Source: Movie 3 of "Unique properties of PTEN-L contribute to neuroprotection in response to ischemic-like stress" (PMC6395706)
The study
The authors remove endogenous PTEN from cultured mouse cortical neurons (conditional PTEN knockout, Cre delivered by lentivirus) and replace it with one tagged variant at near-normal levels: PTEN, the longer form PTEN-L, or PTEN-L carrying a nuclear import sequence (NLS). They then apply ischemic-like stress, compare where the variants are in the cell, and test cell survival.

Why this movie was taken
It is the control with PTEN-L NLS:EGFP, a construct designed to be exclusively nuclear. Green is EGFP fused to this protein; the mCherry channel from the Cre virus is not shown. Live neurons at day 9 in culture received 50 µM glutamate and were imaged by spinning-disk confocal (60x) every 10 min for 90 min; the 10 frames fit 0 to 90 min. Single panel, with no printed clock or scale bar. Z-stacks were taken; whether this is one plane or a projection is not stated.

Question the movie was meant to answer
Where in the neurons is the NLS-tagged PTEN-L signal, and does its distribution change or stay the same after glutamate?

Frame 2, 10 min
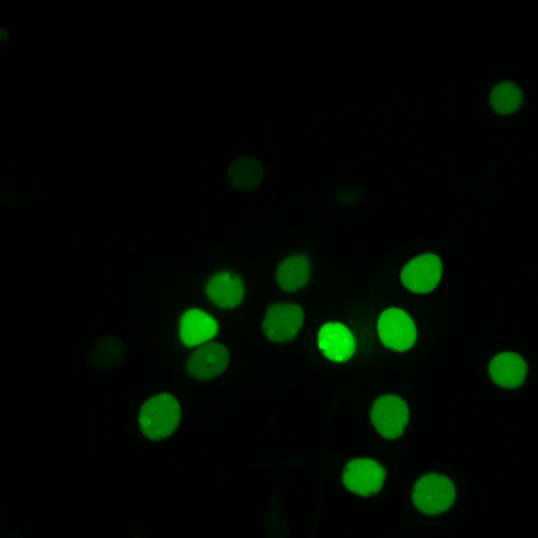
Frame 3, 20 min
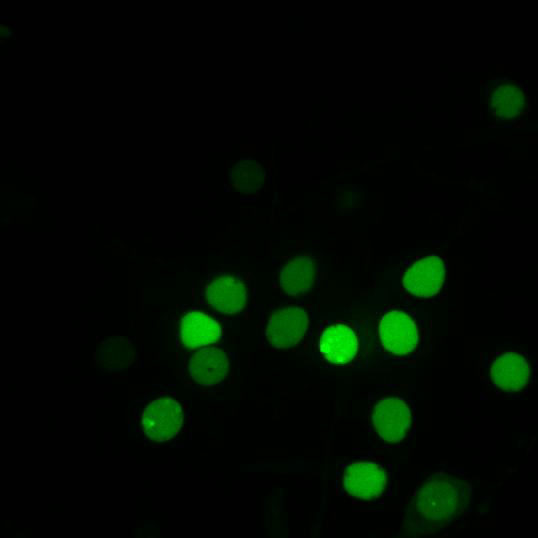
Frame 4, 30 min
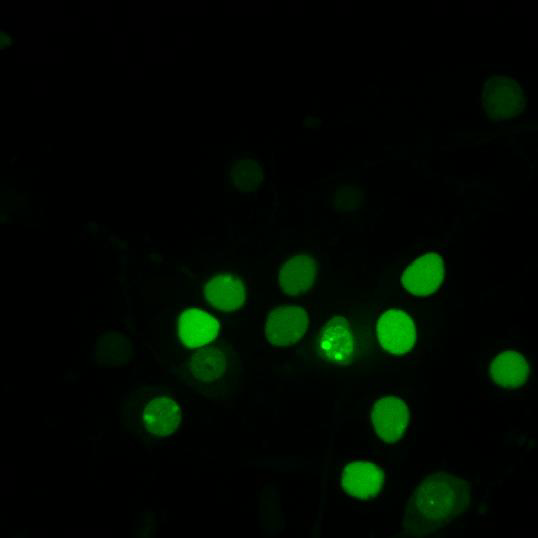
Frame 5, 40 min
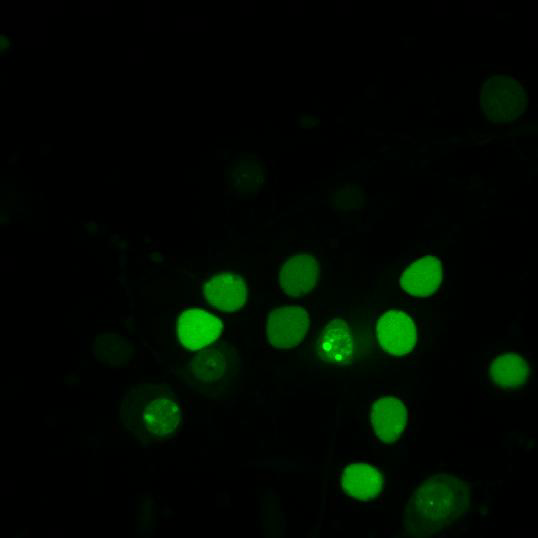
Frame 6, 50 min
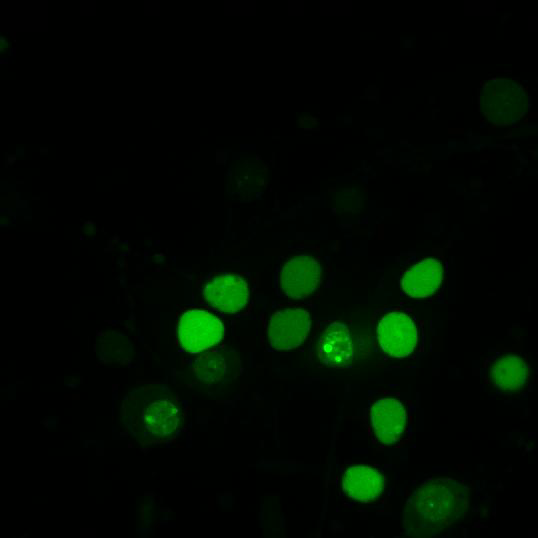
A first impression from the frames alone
Protein gathers into large nuclear foci before the nucleus loses confinement, and the foci outlast the mobile pool. Seen: two rim patches stand out in the brightest nucleus at 10-20 min and a rim spot strengthens in the lower-left nucleus by 20 min, while both nuclei are still full and both somata dark. After the diffuse pool drops at 30 min, the foci and a granular texture remain. Inference: part of the protein becomes bound to chromatin, aggregated or condensed before the leak, which could be an early marker of cell commitment. Saturation at 0 min limits the order in the brightest nucleus; the lower-left cell is cleaner. Not all leaking neurons show large foci, so this may be one of several routes.

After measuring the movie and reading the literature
Bright nuclear spots outlast leaking protein
In 4 of 5 glutamate-stressed neurons that lost a tagged protein from the nucleus, bright spots of it were visible before the loss and stayed behind after it, but spots also appeared in 6 of 9 neurons that kept the protein, so their cause and any link to cell fate are untested.

Neurons carrying nuclear PTEN-L NLS:EGFP were given glutamate. Does the protein gather into foci before the nucleus loses it, and does this mark a doomed cell? The tests that would settle cause and mechanism (DNA dye, FRAP, z-stacks, NLS:EGFP alone, an unstressed movie) do not exist here. What follows is one field of 14 scorable nuclei.

The foci are real. In 4 of 5 nuclei that lost confinement a spot was visible beforehand and remained afterwards. Only one, the unsaturated lower-left neuron, shows clear growth first: its rim spot rises from 1.15 to 1.30 to 1.84 times the nuclear median over 0-20 min, against 1.04-1.10 in plain nuclei, and brightens in absolute terms while the soma is dark. Then green fills the soma. Nuclear signal about halves by 70 min while the integrated spot changes little (2712 to 2305). In the brightest neuron saturation hides the onset and the soma never fills clearly.

Several measurements go the other way. The fifth losing neuron has no spot. Of 9 neurons that kept the protein, 6 show weak to moderate spots at some time, one from 0 to about 80 min. Before any leak, spots of at least 1.15 were present in 4 of 5 losers and 2 of 9 keepers, about 0.06 one-sided with a threshold chosen afterwards: no basis for a marker, nor proof against one. The lower-left spot fades at 80-90 min, another comes and goes, and whole-cell signal also falls.

The best reading is a slow-exchanging fraction at compact sites, perhaps chromatin, enhanced as the nucleus shrinks and unmasked as the free pool leaves. The paper finds a histone with nuclear PTEN-L, with or without glutamate, and its DAPI shows chromocentre-like spots; neither concerns the NLS form. Ischemia-like stress and ATP loss compact chromatin within 10-60 min in other cells. Nucleoli are unlikely because dark holes lie beside spots. Focal change is the main rival: a PTEN:EGFP nucleus has a focus that comes and goes with the plane, which also shows small foci are not unique to the NLS form. Large persistent rim foci were seen in 0 of 2 other movies.

The authors print this field in Fig. 3a and all frames in Supplementary Fig. 2. Foci and leak are visible, but captions say immobile and exclusively nuclear. The nearest paper I opened places PTENbeta in nucleoli, a different site. What is left is a small, unreplicated new case.

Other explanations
1) Focal drift brings a standing focus into the plane: about 25% for the pre-leak rise. For: shift between frames 1 and 2; L2 spot fades and returns; a PTEN:EGFP nucleus shows a focus only at 20-40 min and other dark bodies at 50-60 min; the paper quantified a selected z-plane. Against: LL edge sharpness steady (0.233, 0.225, 0.234 at 0-20 min) and the spot then stays 50 min. May explain the late LL fade (edge 0.19 to 0.14).
2) Aggregation or condensation of the NLS fusion, or a stress body such as PML: about 20%. For: absolute gain in LL, few large foci. Against: two of the brightest nuclei (L1, R1) have none, dimmer D3 and L2 do; small foci in PTEN:EGFP. No marker.
3) Nucleolar targeting by the arginine-rich N-terminus: under 5%. Dark nucleolus-like holes lie beside the spots in L2 and UL.
4) Pure unmasking without earlier gain: contradicted in LL in this plane (excess 17 to 89 while median 116 to 106); not excluded in BR (saturated), D3 or L2.
5) Noise, compression, saturation: rejected for LL only by the null 1.04-1.10; weak spots of 1.15-1.2 are small effects.

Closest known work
Nearest opened: PMC5376652 (passages): PTENbeta-GFP concentrates in nucleoli, with an arginine-rich N-terminal stretch examined as the signal; PTENalpha-GFP mainly cytoplasmic. Same: sub-nuclear accumulation of a long PTEN. Left as new: non-nucleolar-looking foci of PTEN-L NLS in stressed neurons that stay when the diffuse pool is lost.
PMC4635527 (opened, passages): ischemia-like deprivation compacts chromatin in HL-1 cells within 1 h and H1-GFP slows in HeLa. Differs: not neurons, not PTEN, no leak.
PMC3694102 (opened, passages): ATP depletion compacts chromatin within 10 min in HeLa.
PMC8266328 (opened, passages): PTEN enters neuronal nuclei after OGD; no foci in passages read.
PMC11094138, PMC12813979 (abstracts only): PTENalpha/beta binds WDR5; WDR5 forms nuclear puncta.
PMC5206745 (abstract; targeted read gave only references): calpain and nucleoporins in dying motor neurons, relevant to leak only.
Ten title/abstract searches found no paper with this sequence; that is a limited search.

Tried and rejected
Noise: rejected for LL by null nuclei. FR was first listed as a null but reaches 1.16 at 60 min, so it is now counted with spots. Falling background as sole cause: rejected for LL only. Foci as a requirement for loss: rejected (UR has none). Foci as predictor: not rejected outright; 4 of 5 against 2 of 9, about 0.06 one-sided, post hoc, too few. Expression level alone: L1 and R1 bright without foci. Permanent retention: rejected in LL. Automatic L2 segmentation merged with its neighbour (contrast above 2 in a check invalid), replaced by a disc that may still touch the neighbour from 70 min. Noise scans in the other movies often caught cytoplasm; only nuclei checked by eye were used.

